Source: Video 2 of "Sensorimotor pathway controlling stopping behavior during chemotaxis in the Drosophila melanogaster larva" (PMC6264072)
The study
The authors ask how the nervous system of the Drosophila melanogaster larva links smell to the control of locomotion. They silence or optogenetically activate (red light, CsChrimson) chosen descending neurons, track behaviour, image neural activity and trace circuits by electron microscopy.

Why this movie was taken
It illustrates the preparation used to follow single body segments. A larva (probably third instar, the stage used for the behavioural tests) is held on a transparent PDMS slab by two micro-dissection pins, one at the tip of the head and one at the tail. The pigmented denticle bands on the ventral cuticle serve as natural landmarks for each segment; their displacement along the head-tail axis is what the authors measure. Single greyscale view on a bright background, no fluorescent marker evident. Genotype, frame interval and scale are not given, and no clock or scale bar is visible in the two frames seen. Neither caption nor frames say whether a light stimulus is applied, or which end is the head.

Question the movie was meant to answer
When a larva is pinned at both ends, do its body segments move, and if so which ones, when and in what pattern?

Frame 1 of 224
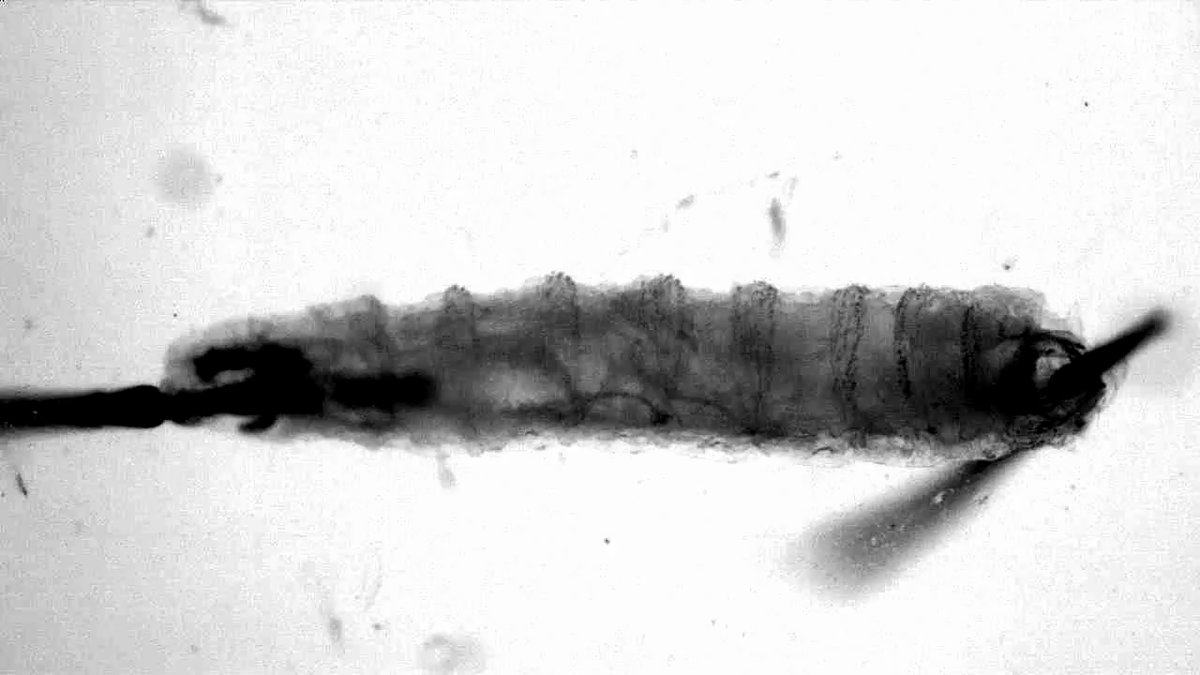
The larval body wall is a segmented, fluid-filled muscular tube. In each segment, motor neurons of the ventral nerve cord drive longitudinal and transverse muscles, which pull against the cuticle and the pressurised hemolymph. In freely crawling larvae, contraction passes from segment to segment, tail to head for forward runs and head to tail for backward ones, while denticle belts on the ventral cuticle grip the substrate. Descending neurons carry brain commands, including those shaped by odour, to these cord circuits. Pinning both ends prevents travel, so the preparation tests whether the cord still produces segmental movement, with each belt marking its own segment.

The larva is now extended between the pins, and about eight belts can be followed, most clearly along one flank, where they project in profile; the animal therefore lies partly rolled. The tapered end, with a dark forked structure that may be the mouth skeleton merging with the pin, is probably the head. Belts are roughly evenly spaced through mid-body but closer together near the blunter, probable tail end. Those segments may be contracted, compressed by the pin, or simply shorter; one frame cannot distinguish these, nor show whether the larva is resting or mid-wave.

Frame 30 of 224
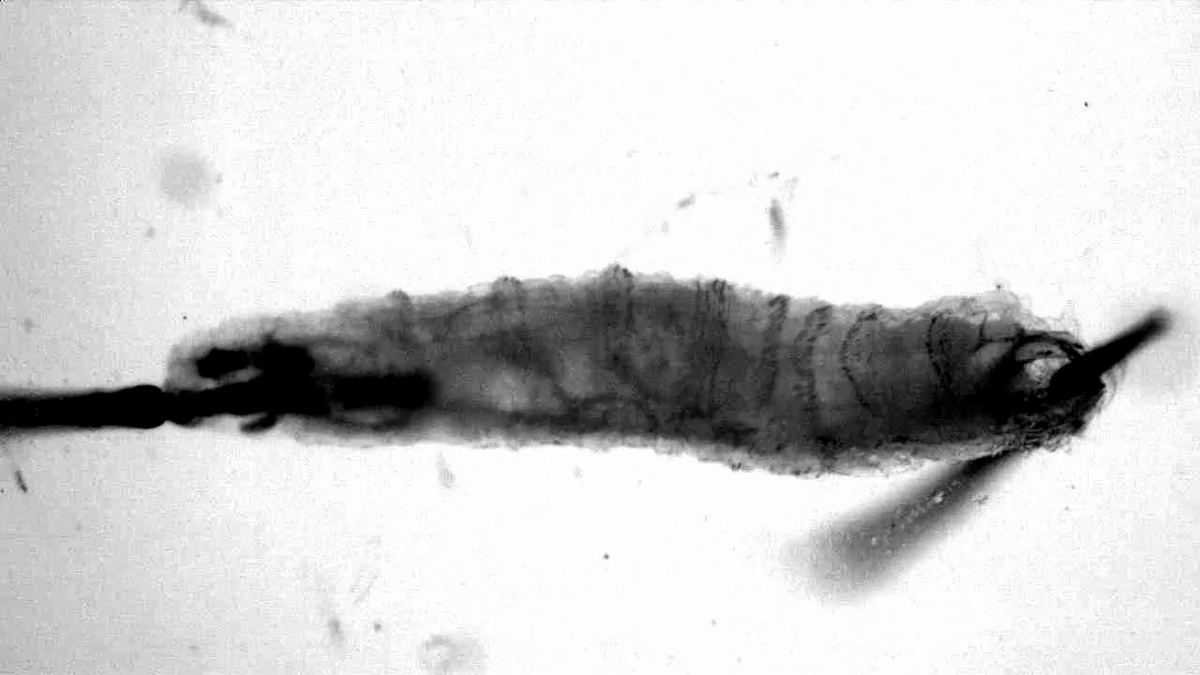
The pinned larva's body wall is contracting, and the shortening has begun to travel from the tail toward the head, the direction of a forward-crawling wave. At first the mid-body belts slide slowly tailward while the posterior segments shorten. Then, late in the interval, the posterior belts swing quickly headward: the gap nearest the tail reopens while the tightest spacing shifts into more anterior segments. This suggests that at least part of the initial tail-end crowding was contraction.

With the tail anchored, shortening posterior segments drag the more anterior ones back and stretch them, which explains why anterior belts move tailward although the wave advances headward. The mid-body also widens and bows, as expected if longitudinal muscles shorten a fluid-filled tube and displace hemolymph.

Underneath, segmental motor circuits are probably firing in sequence, with posterior segments relaxing as anterior neighbours are recruited. Struggling against the pins could contribute to the bowing, and the wave has not yet reached the head.

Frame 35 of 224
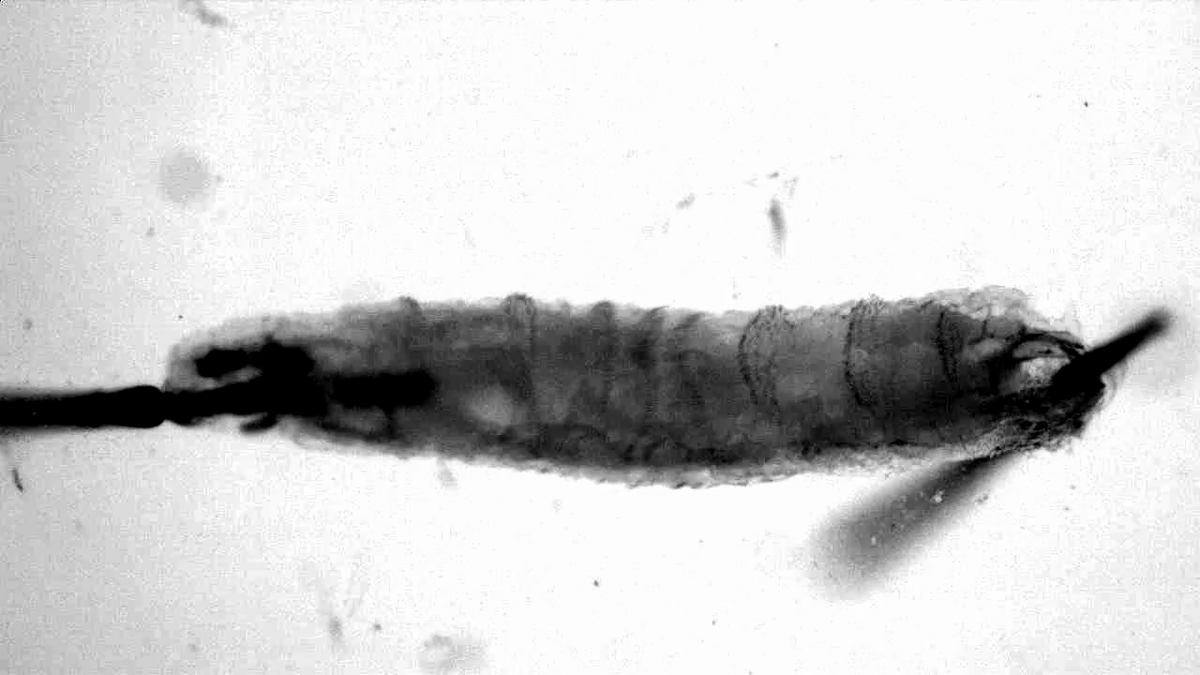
The forward-type wave is advancing through the mid-body: each segment shortens as the one behind it re-extends. The tightest belt spacing shifts about one segment headward. The two gaps behind this zone reopen, the more posterior to roughly twice its width, because the sixth belt stops its headward run while the fourth and fifth keep going. The third distinct belt from the head soon follows, whereas the two ahead of it are still drawn slightly tailward, so their segments are not yet clearly recruited.

This handover strengthens the case for a propagating motor pattern over undirected struggling. Work on other larval preparations found premotor interneurons exciting motor neurons in their own segment while delaying activity in the next anterior one through inhibitory partners (PMC4829418); a similar relay probably operates here. Re-extension probably combines muscle relaxation, hemolymph pressure and the pull of contracting neighbours. The bow toward the belted flank flattens and the opposite flank fills out, perhaps because contraction is uneven around the body or because the pinned larva twists.

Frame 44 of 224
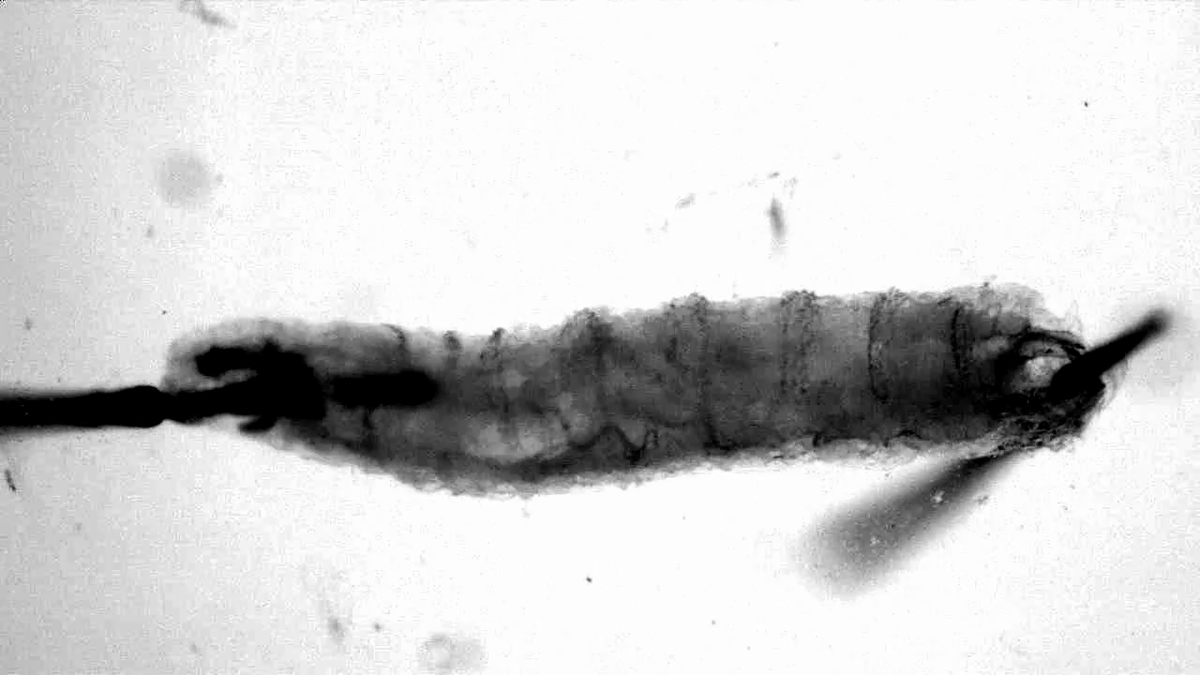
The forward-type wave has reached the anterior segments. The tightest belt spacing moves from mid-body to between the second and third belts. The second belt, nearly still before, now accelerates headward, roughly halving its gap to the first belt, which barely moves. This late recruitment, after its posterior neighbours, supports sequential activation. The flank's bulge also travels headward, probably because shortened segments displace hemolymph and viscera.

Behind the wave, segments re-extend in order: the fourth belt surges headward and then steadies, while the gap between it and the fifth grows two- to threefold. The fifth belt moves headward, then rebounds tailward, and the three behind it drift tailward throughout, slightly closing their spacing. Because the mid-body is the part that lengthens, held forward by the shortening front, its relaxing segments probably push the rear ones against the anchored tail. Early firing of posterior motor neurons for another wave could also explain this crowding; belt movements alone cannot separate passive push from active contraction.

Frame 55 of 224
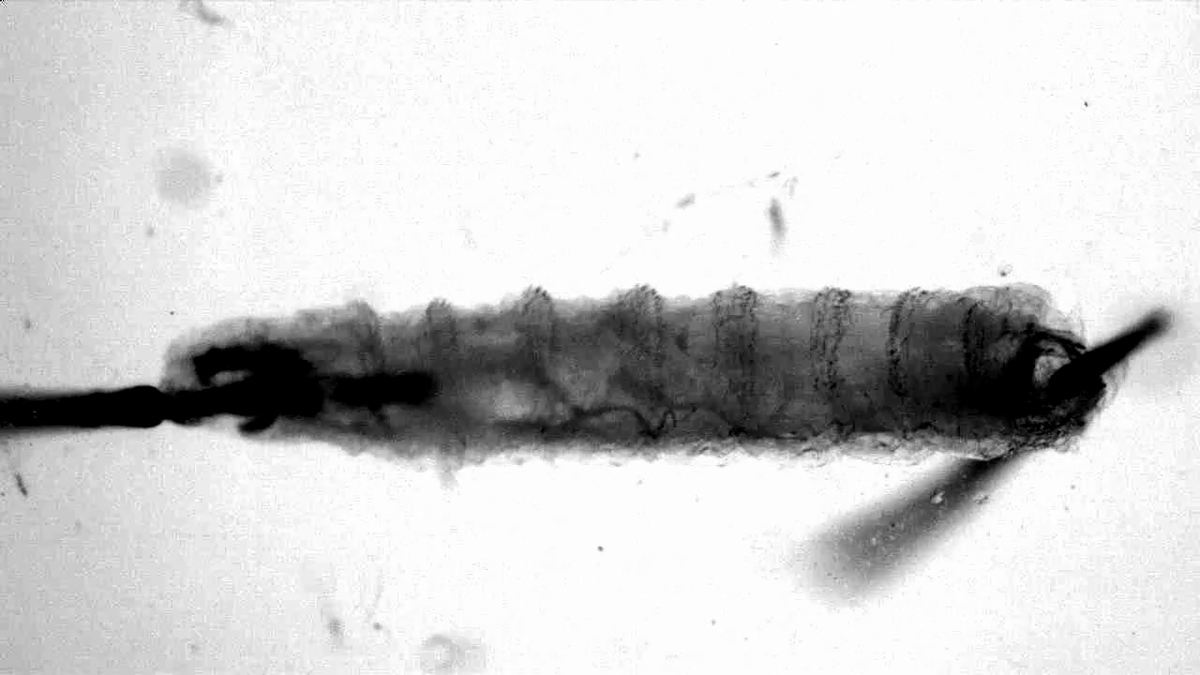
The forward-type wave has passed through the last segments that can be followed, and the body is settling back to an extended, nearly straight posture. The first belt, previously almost still, now moves headward, fastest early in the interval, and then stops, so the region between it and the head pin shortens last. Behind it, the gap between the second and third belts roughly doubles, the first gap widens too, and the flank's bulge flattens.

As these anterior segments re-extend against the fixed head, the third and fourth belts shift tailward, slowly at first and then faster. Belts farther back move progressively less, and their gaps each shrink by about a tenth. That shared, graded shortening fits anterior muscles relaxing and the stretched body wall recoiling toward the anchored tail. The segmental motor circuits are probably between bursts, but early posterior firing for another wave remains possible: the tail-end gaps shorten at least as much as those in mid-body, without yet collapsing in sequence.

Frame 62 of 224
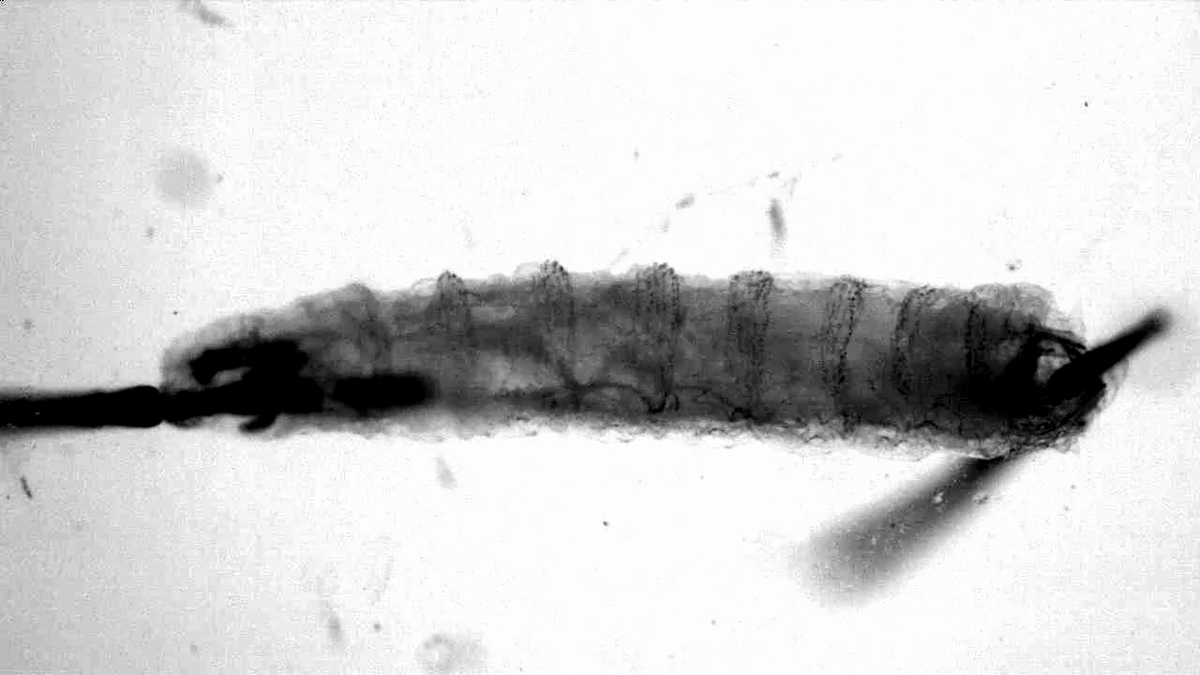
The body wall is still shifting toward the anchored tail, but shortening is now concentrated in the posterior segments, which probably marks the build-up to another forward-type wave. The middle belts move tailward together, quickly at first and then more slowly, whereas those nearest each pin barely move. The gap between the sixth and seventh belts shrinks by roughly a seventh, while the first two gaps behind the head widen by about a tenth and the mid-body gaps change little.

This pattern weakens the earlier idea of recoil shared along the body: the middle segments now behave as a passive link, pulled back as the anterior body stretches. It resembles the tailward slide that preceded the first wave, so posterior motor neurons are probably firing, although anterior relaxation could contribute. The trunk also bows toward the belted flank, mostly early on, perhaps from uneven muscle tension. No headward handover is visible yet, so a second wave remains unconfirmed.

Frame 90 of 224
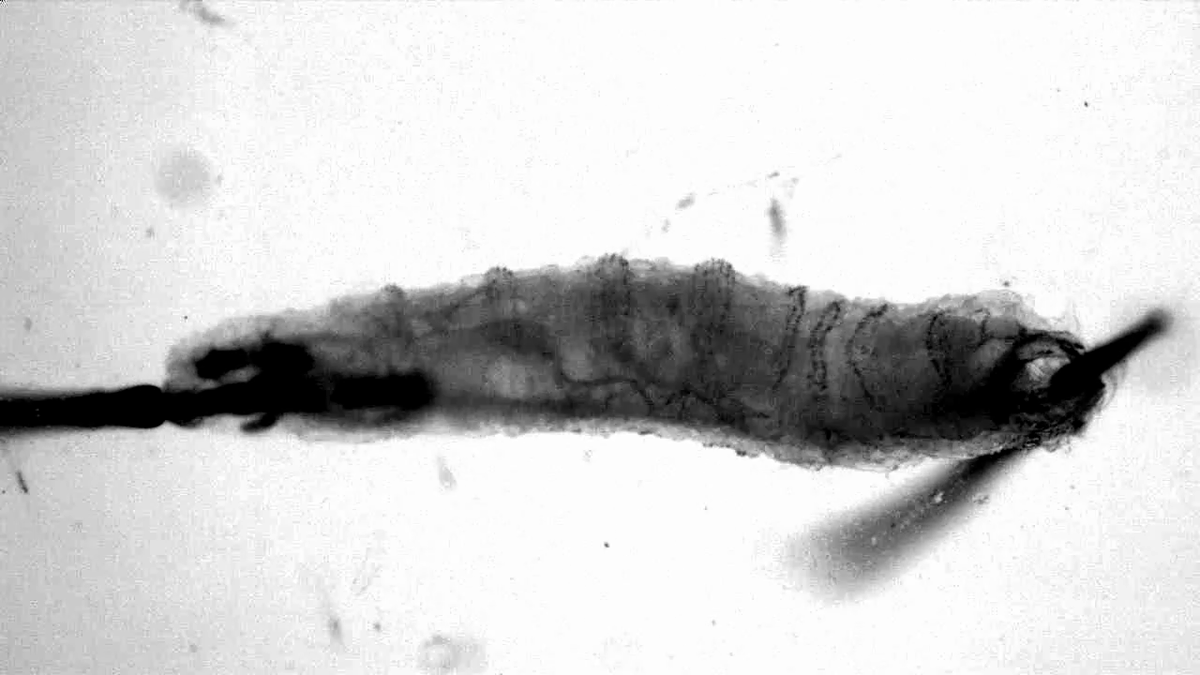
The rearmost body wall launches a second forward-type wave, confirming the build-up suspected at frame 62. At first the middle belts are drawn tailward, slowly and then faster, as the gaps on either side of the seventh belt each close by about a third and the anterior segments stretch. The eighth belt, nearest the tail pin, then moves headward by almost half a segment length. It turns just before the sixth and seventh, which follow almost together around frame 80, and the fifth reverses last. The gap between the fifth and sixth belts collapses to roughly a third of its width and the gap behind the seventh reopens, while the fourth and those ahead of it still move tailward.

Posterior motor neurons probably sustain shortening against the anchored tail until activity passes to anterior neighbours and the rear segments relax. In freely crawling larvae, posterior longitudinal muscles likewise contract between waves (PMC10409504). The bow and posterior bulge are consistent with displaced hemolymph, although uneven contraction or twisting could contribute. Recurrence with the same direction and order argues against random struggling. Belt motion alone cannot show whether brain commands or stretch feedback trigger each cycle.

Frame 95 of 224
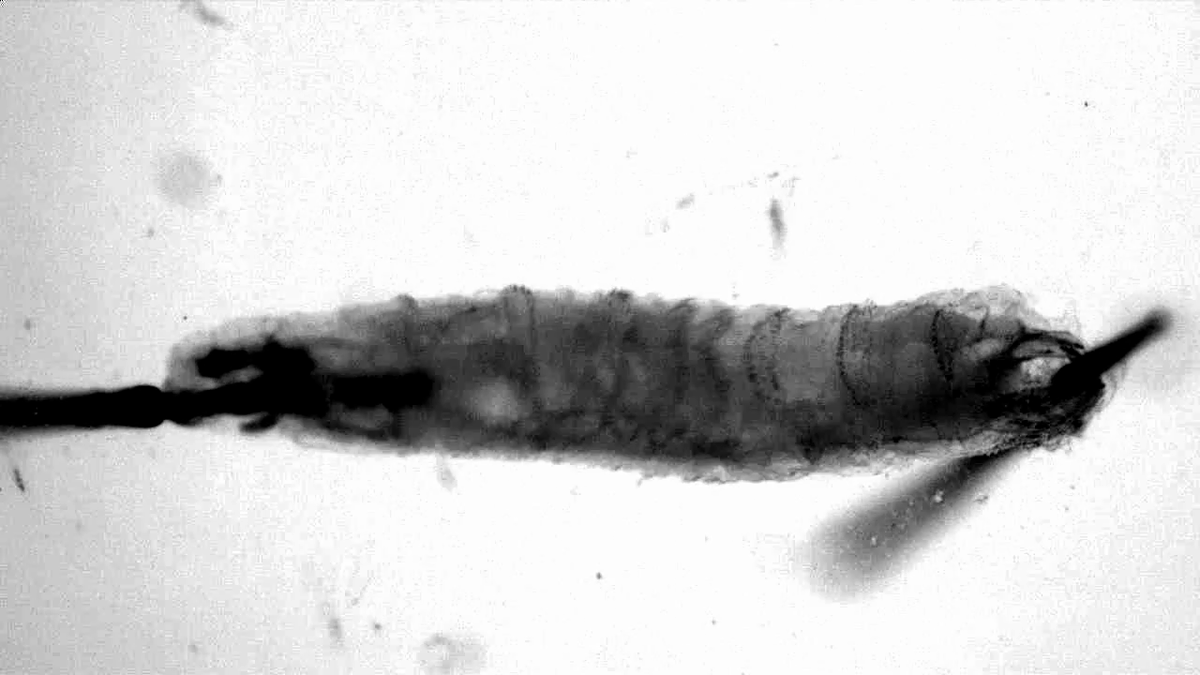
The second forward-type wave is crossing the mid-body: segments shorten in turn while those behind re-extend, repeating the handover seen around frame 35. The fifth belt runs headward throughout. The fourth holds still at first, then follows it, and the third creeps tailward before turning headward only at the end. The tightest spacing therefore shifts from between the fifth and sixth belts to between the fourth and fifth. The third-to-fourth gap is also closing, so neighbouring segments overlap in contraction rather than strictly taking turns.

Behind this zone, the sixth-to-seventh gap roughly doubles as motor drive there probably ends. Ahead, the first two belts are still drawn slightly tailward, as expected of segments stretched by the shortening mid-body before their own recruitment.

The bow again flattens while the opposite flank fills out, as it did at this stage of the first wave. That repeat makes the bend more likely to be part of the wave's mechanics, such as uneven muscle tension in a rolled animal, than independent struggling.

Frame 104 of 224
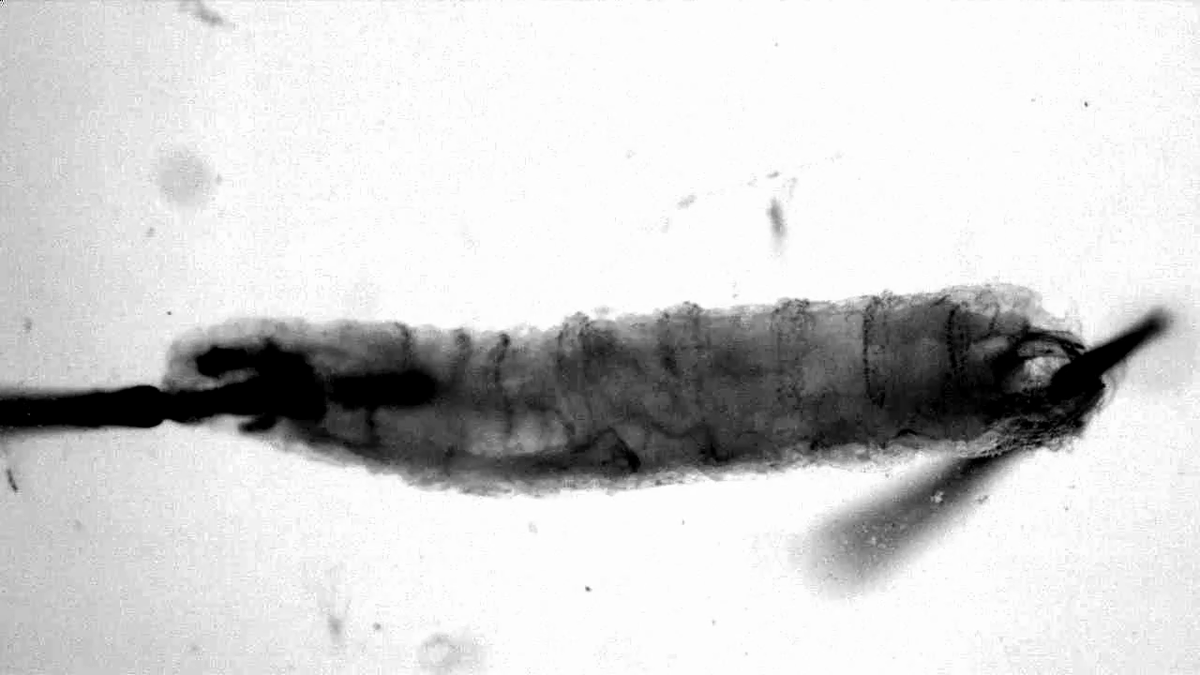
The second forward-type wave has reached the anterior segments, matching the stage seen at frame 44, so the motor rhythm repeats roughly every 60 frames. The fourth belt runs headward quickly and then slows, the third travels throughout, and the second starts only after a pause, nearly halving its gap to the still almost stationary first. The tightest spacing passes from the fourth-to-fifth gap through the third-to-fourth, which closes and reopens, to the second-to-third. Each local circuit therefore probably stays active for a limited burst that overlaps its neighbours' bursts.

Behind the wave, the fourth-to-fifth gap nearly triples and the fifth-to-sixth roughly doubles. The sixth to eighth belts creep tailward as contracted mid-body segments re-extend against the tail. The rear gaps change little, so another posterior contraction is not evident. The bulge on the opposite flank moves headward and the internal organs shift, probably because segment shortening displaces hemolymph and viscera together.

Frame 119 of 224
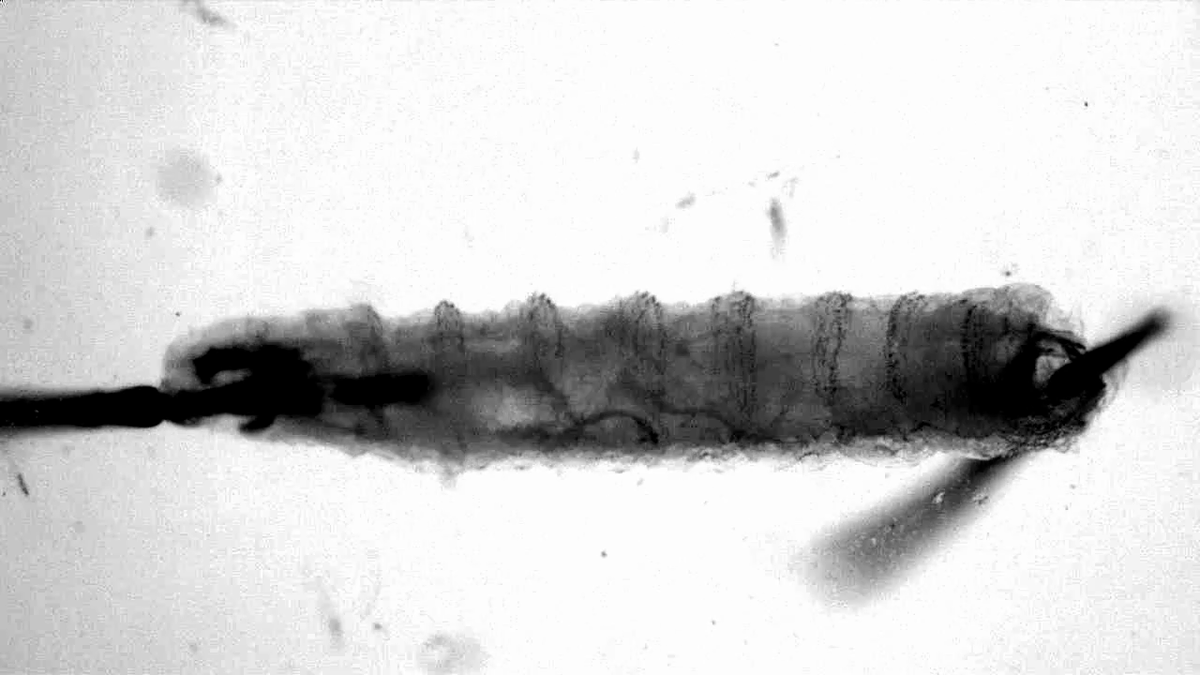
The second forward-type wave finishes at the head, and the body wall returns to the extended, nearly straight posture seen after the first. The first two belts run headward early, then stop, so the region against the head pin again shortens last. By then the fourth belt is already sliding tailward. The third holds, then follows, and the second later rebounds by nearly half. The gap between the second and third belts more than doubles, showing that rear segments re-extend while the front is still contracting. The flank bulge flattens as these segments lengthen, probably letting hemolymph redistribute.

Farther back, belts move tailward by progressively smaller amounts. The fourth-to-fifth gap loses about a fifth and the sixth-to-seventh about a quarter, while the gap behind the seventh changes little. Recoil of the re-extending anterior body probably explains the graded shift, but the extra shortening between the sixth and seventh belts could mean that posterior motor neurons are already starting a third cycle. No headward handover is visible yet.

